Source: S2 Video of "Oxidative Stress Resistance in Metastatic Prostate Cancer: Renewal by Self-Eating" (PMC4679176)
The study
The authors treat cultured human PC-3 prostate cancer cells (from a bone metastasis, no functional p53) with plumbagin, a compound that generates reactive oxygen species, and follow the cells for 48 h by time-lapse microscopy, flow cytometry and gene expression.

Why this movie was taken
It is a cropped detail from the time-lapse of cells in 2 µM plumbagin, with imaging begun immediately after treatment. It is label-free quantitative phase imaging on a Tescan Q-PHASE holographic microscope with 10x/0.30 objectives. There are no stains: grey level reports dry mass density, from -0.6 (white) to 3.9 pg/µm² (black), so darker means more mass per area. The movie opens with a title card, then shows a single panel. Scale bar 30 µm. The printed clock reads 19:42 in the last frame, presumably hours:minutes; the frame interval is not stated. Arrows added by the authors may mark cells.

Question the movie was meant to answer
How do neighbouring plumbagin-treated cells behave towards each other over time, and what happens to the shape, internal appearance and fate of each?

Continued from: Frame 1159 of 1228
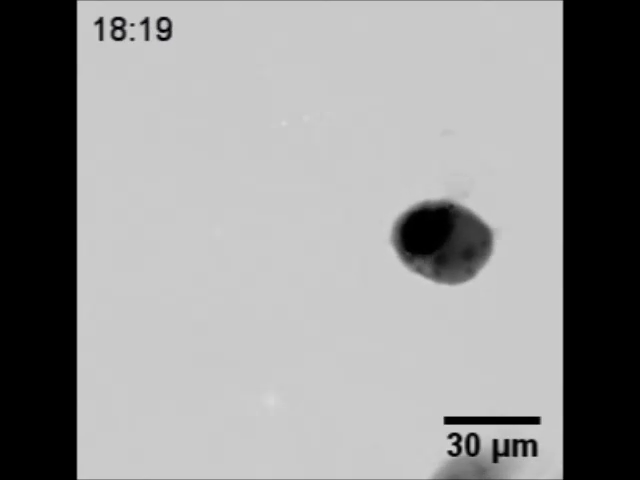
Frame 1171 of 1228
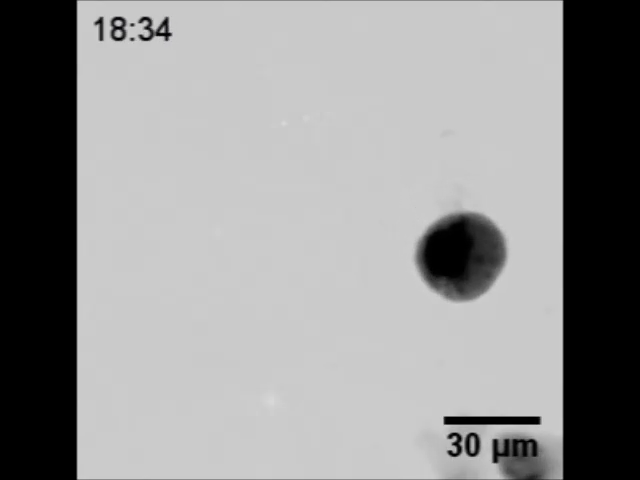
The host rounds up again and keeps moving with its engulfed load, about 7 µm in 15 minutes, roughly twice its recent pace. Its oval of about 32 by 27 µm becomes a near-circle 28–29 µm across by 18:34. Its last flank process is gone by 18:27, while thin wisps persist at the rear. Probably cortical tension is rising as adhesions weaken. Travel without an obvious lamella makes partial detachment more plausible than I allowed, although the contents keep their general arrangement, which argues against free rolling. Nothing shows blebbing.

The dense remnant changes from oval to angular, with a straighter edge facing the host's presumed nucleus, so compression or overlap with nearby dense material is likelier than digestion. The pale spots beside it coarsen and fade, and the nucleolus-like spots dim mainly after 18:27, as they did in the earlier rounding. Another cell crawls farther into view behind a broad lamella, still about 40 µm away, so local conditions still permit spreading.

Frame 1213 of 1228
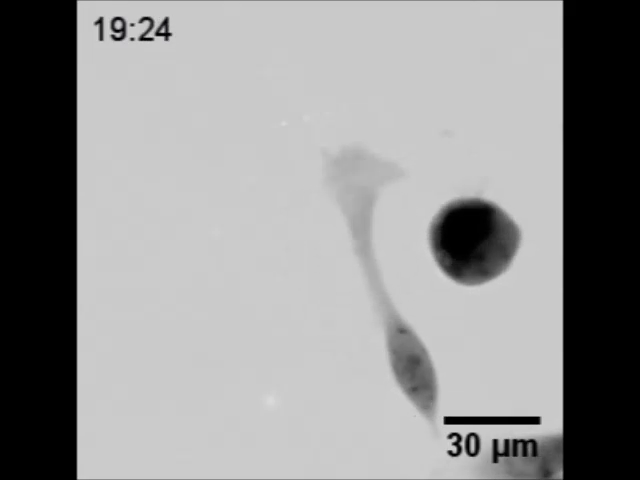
The host now mostly stands still with its load while a neighbouring cell shows what strong motility looks like here. That neighbour spreads an approximately 30 µm fan close to the host by 19:06, then streamlines into a spindle almost 100 µm long that passes the host by 19:18, its stalk some 17 µm away. Probably Rac/Arp2/3 actin growth pushes the front, and myosin with rear release brings up the body. Any contact was brief at most, so proximity alone does not lead to engulfment. A second cell body is also in view by 18:40.

The host stays round, 27–29 µm across, and moves only about 6 µm in 50 minutes, back toward its wisps, which are probably retraction fibres still tethering it. It is not wholly quiet: a faint tag reaching about 8 µm appears beside its lower-mass flank at 18:48 and is gone by 18:55, probably a short-lived ruffle, before the fan arrives. Its dense region turns slowly within the outline, by roughly 10–15° at 18:55 and 25–30° by 19:24, suggesting weak adhesion or internal rotation. The near-black region is no smaller, about 18–19 by 14 µm with adjacent material, so digestion remains unshown. Faint nucleolus-like spots are still visible around 19:06, and the outline stays intact, without blebbing.

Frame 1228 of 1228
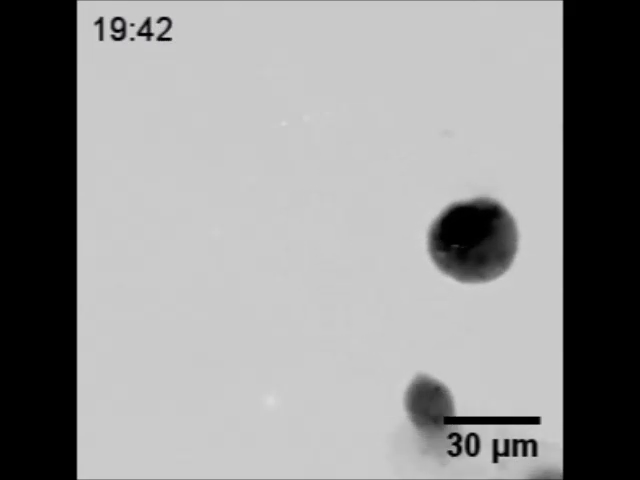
The neighbouring cell abandons its front and reverses polarity, while the host ends the movie still holding a dense load. The neighbour's fan and stalk recoil by nearly 30 µm between 19:24 and 19:28. By 19:31 it tries another fan, with a faint veil coming within a micrometre or two of the host, then drops it and spreads lamella at its opposite end. Its body moves about 11 µm away and shortens to 19 µm, darkening as mass piles up. Rho/myosin contraction probably wins at the old front while Rac activity moves to the new one. Contact inhibition is possible, but the first recoil preceded this approach.

The host stays 27–29 µm across and unblebbed. Its near-black region keeps its size and shape, about 19 by 14 µm, and only turns within the outline by roughly 10–25°, so nothing is lost from it that the scale can show. Pale slivers inside it from 19:36 could be fluid, but they are thin, sharp-edged and set in material beyond the scale's dark limit, so phase-unwrapping errors are likelier.

Overall, the movie supports engulfment and partner death, not clear fusion or completed digestion, and without an untreated control it cannot assign the cause to plumbagin.

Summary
Two PC-3 cells begin as close neighbours, and by the end one appears to hold the other's dead remains. The host contracts against its compact partner within 15 minutes and respreads by about 00:33, joined to it along one side. Between 01:45 and 02:49 the partner pales, loses its outline and is drawn into one body, while actin-driven lamellae keep forming at the margin. The pair's summed dry mass stays within a few percent from 00:00 to about 09:12, so the partner is taken in whole and the darkening is compaction. Around 05:46 a rounded inner body appears inside a paler ring. Between 09:12 and 09:25 the inner material collapses into a near-black sphere in a fluid-rich compartment, probably as the partner dies and loses water. The host then drains that space, which closes by 14:18, while the near-black area grows rather than shrinks. From about 17:40 the host rounds, loses most of its lamella and slides slowly with its load, without blebbing. Spreading neighbours show that the substrate still supports adhesion. The host probably survives to 19:42, but shape alone cannot prove viability.

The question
Partly answered. The neighbours approach, join and become one outline (frames 181–385), and later form a cell-in-cell pattern (best by frame 742). The partner goes from compact dome to granular mass to condensed remnant, so its death is likely. The host stays motile for hours, keeps nucleolus-like spots and ends round and dense (frame 1228). Fusion is not established: projected mass cannot resolve membranes, the merging at 02:49 could be overlap, wrapping or fusion, and the bounded compartment argues against full mixing. Digestion is not established either. The remnant sits beyond the dark limit of the scale, so loss inside it would be hidden, and in adherent MCF7 cells the last stage of entosis takes more than 24 h [PMC5624876], longer than the ten hours left here. One pair cannot implicate plumbagin. In the study's own untreated movie, PC-3 cells also round to very dark spheres and overlap neighbours, so darkness alone marks neither death nor cannibalism; I did not count cell-in-cell events in either condition.

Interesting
1. The fluid compartment empties between about 11:00 and 14:18 while the near-black area grows, first by about 10% and then further as neighbouring dense material joins it, so water export may be separable from digestion. I am fairly confident of the drainage, not its mechanism. LAMP1 and LC3 reporters, PIKfyve inhibition and unsaturated dry-mass measurement of the remnant would test this.

2. A pale sphere appears by 14:33, about 15 minutes after the crescent closes, later travels with the host and breaks up by 18:09. It may be a dilute vacuole receiving exported fluid and then dividing. It is never paler than bare substrate, so medium taken up by macropinocytosis fits too. Confidence is low to moderate, since an external particle is possible. Fluorescent dextran, preloaded or added late, with a membrane marker would distinguish these.

3. The late host rounds and its nucleolus-like spots fade. Attempted mitosis is possible, and an engulfed cell can leave its host binucleate in culture [PMC6901391], but about two hours pass without division and faint spots are still visible around 19:06. Rounding of the host is also a normal late stage of entosis in MCF7 cells [PMC5624876]. A third possibility is the start of the host's own death: in the study's entosis movie, a merged pair rounds to a near-black sphere by about 26:42 and is a pale, swollen remnant by 33:06. Confidence is low. Longer imaging with a viability dye, and H2B or phospho-histone H3, would decide.

